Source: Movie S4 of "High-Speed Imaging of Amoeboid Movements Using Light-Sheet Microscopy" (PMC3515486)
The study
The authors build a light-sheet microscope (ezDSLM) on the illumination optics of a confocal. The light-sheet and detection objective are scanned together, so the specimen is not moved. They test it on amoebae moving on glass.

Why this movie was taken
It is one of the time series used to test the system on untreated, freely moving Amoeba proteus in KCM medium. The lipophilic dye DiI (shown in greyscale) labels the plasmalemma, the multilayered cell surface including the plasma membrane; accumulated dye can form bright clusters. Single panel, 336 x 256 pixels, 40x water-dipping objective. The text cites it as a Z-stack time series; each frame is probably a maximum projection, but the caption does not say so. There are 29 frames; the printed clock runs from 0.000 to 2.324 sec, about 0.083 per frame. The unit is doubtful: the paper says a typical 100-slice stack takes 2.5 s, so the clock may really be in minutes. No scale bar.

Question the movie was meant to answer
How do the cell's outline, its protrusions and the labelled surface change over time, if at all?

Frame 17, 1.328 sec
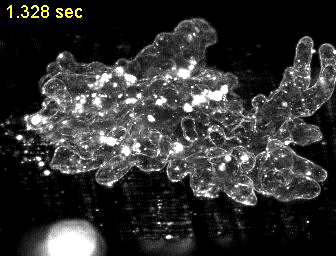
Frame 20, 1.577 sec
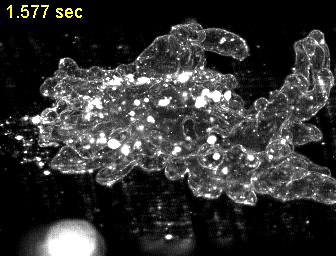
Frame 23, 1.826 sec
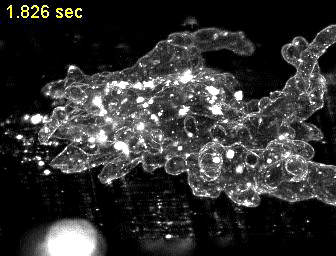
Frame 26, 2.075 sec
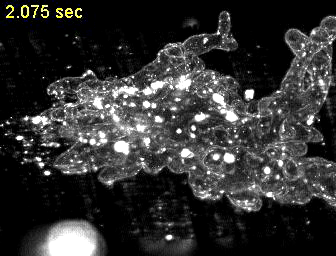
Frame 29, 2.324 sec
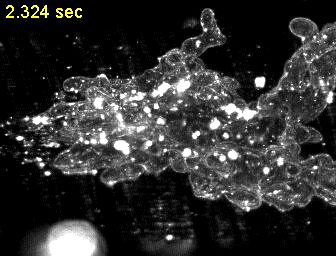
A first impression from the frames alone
One compact DiI aggregate splits off, leaves the cell outline and keeps moving away with its direction organised. Seen: the large group breaks into beads (frames 19-20). The outermost bead moves steadily outward, crosses the faint margin by about frame 24, stays compact, and later turns in the direction in which the forked arm extends before slowing. Background specks stay still. Established: A. proteus carries a thick surface coat, and DiI aggregates stick to its membrane. Inference: the cell may be shedding coat-bound material, or a thin unlabelled coat strand may still tether the aggregate to the moving surface. Steady motion that slows, rather than random drift, makes a tether or drag by fluid beside the arm worth testing.

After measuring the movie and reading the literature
Dye clump lying outside an amoeba drifts off
One bright lump of dye that seems to leave an amoeba was already sitting outside the cell's labelled membrane, as the paper's own optical slices show, and it moves in the same general direction as its neighbours until it no longer overlaps the cell in the flattened view.

Not testable here: there are no slices for frames 24-29, no coat label and no free beads at the lump's height. What holds or carries the lump is therefore unknown.

The first reader saw one bright dye lump split from a larger group, cross the amoeba's margin and move into the dark medium. That is in the pixels, for 1 bead in 1 cell. It is a separate object from frame 21. It travels about 21 um over frames 20-29 along a fairly straight path (straightness 0.89) and turns toward the image top in the last three steps. Slowing rests on one step. Light around it falls to 4-5.5 grey levels by frames 27-29, and in frames 28-29 it is about 3.6 um clear of the cell in projection. Field drift is at most 0.3 px per frame.

Depth changes the interpretation. The movie appears to be a flat projection, but the paper prints slices of this cell. Arm shape and bead position place Fig. 3C and Fig. S2 between S4 frames 20 and 21 (inference). In slices Z43-45 the dye group lies outside the labelled contour, on the medium-facing side. In Z45-46 one bead, at the tracked bead's position, stands in dark medium some 14-20 um above the contour within the slice; a nearby bleb means the true distance may be a few um. Movie S3, the same cell at about frame 15, shows the group projecting from the surface. So the apparent crossing of the margin is best read as a projection effect: the lump was already outside the membrane.

Its steps co-vary with the retained group (0.91 in x, 0.77 in y, eight steps), but it covered 30 px in x against 45, and went the opposite way in y. An unlabelled strand or dragged fluid could each do this. No strand is seen at high gain; a faint haze joins beads in Z45. Still background specks do not help, since they lie on the glass. A speck comparison in Movie S2 was inconclusive.

A clump clear of the outline is seen in 2 of 4 other movies, one each in S2 and S5, the latter by eye. The nearest paper opened, PMC9986612, states that DiI forms clusters in water that stick to this species' membrane, which moves forward. A loose pile of dye, carried forward and coming apart, is enough. Active shedding of coat is not shown.

The practical point is small: the source calls such clusters landmarks 'on the plasmalemma', yet its slices show this one group off the labelled membrane.

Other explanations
About what the bead is: (a) outside the membrane, as above, 85%. (b) Still lying on a dim membrane in frames 27-29, about 5%: against, ring median 4-5.5 grey levels and the earlier slices; not excluded by slices at those frames. (c) Coat material actively shed by the cell, about 8%: no coat label, not tested; a loose pile coming apart needs no active process. (d) Drift, stage motion or splicing, under 2%.
About what carries it (a separate question): fluid dragged by the moving cell, about 50%. For: a particle a few um from a moving surface is carried at near its speed (established physics). The static specks are no control, because in side views they lie on the glass. Unlabelled coat or mucus strand, or adhesion to other aggregates, about 40%. For: step correlation with the retained group, 0.91 in x and 0.77 in y, n=8; haze in Z45. Against: no strand at high gain in the projection; diverging paths. These two are not separated by any measurement here. Other, about 10%: Brownian motion alone is unlikely (straightness 0.89 over 20.6 um). Sinking is unlikely: the bead moves toward the image top, away from the glass in slices, with the excitation objective above a tilted glass (Fig. 2).

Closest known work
PMC9986612 (opened, parts read; Biol Open 2023, A. proteus, light-sheet) is the nearest. It states that DiI forms particle-like clusters in water that adhere to or partially stain the membrane, uses them as markers, and finds the membrane moving in the direction of locomotion (dorsal posterior 0.97, dorsal anterior 3.06 um/s). It cites bead and charcoal studies (Griffin and Allen 1960; Haberey 1969; Grebecki 1986) with forward transport; those were not opened. Same: DiI particles carried forward on the dorsal side. Different: the parts read describe attached particles. PMC3515486 (source, opened): slices show the separated bead without comment. What is left as new: only that one such clump, 1 in 1 cell, was off the labelled membrane and later cleared the outline. Other searches returned no closer title or abstract.

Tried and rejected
Drift or repeated frames: rejected. Static specks as a fluid-drag control: not usable, they lie on the glass in side views. S2 clump against seven specks, to test shared fluid motion: step correlations x -0.07 to 0.39, y -0.35 to 0.60; one speck at (217,54) stayed still, several tracks look like mislinks; this gives no support for a shared fluid flow but is inconclusive. S2 clump clearance of 9.1 px at frame 6 is at the mask limit and is not used. S5 automatic track switched objects and was dropped. Clearance of 2.8 px in frames 19-27 is mask-limited and not used. Against my reading: the bead and the retained group moved 30 and 45 px in x and in opposite y directions. The bead track before frame 21 is unreliable.

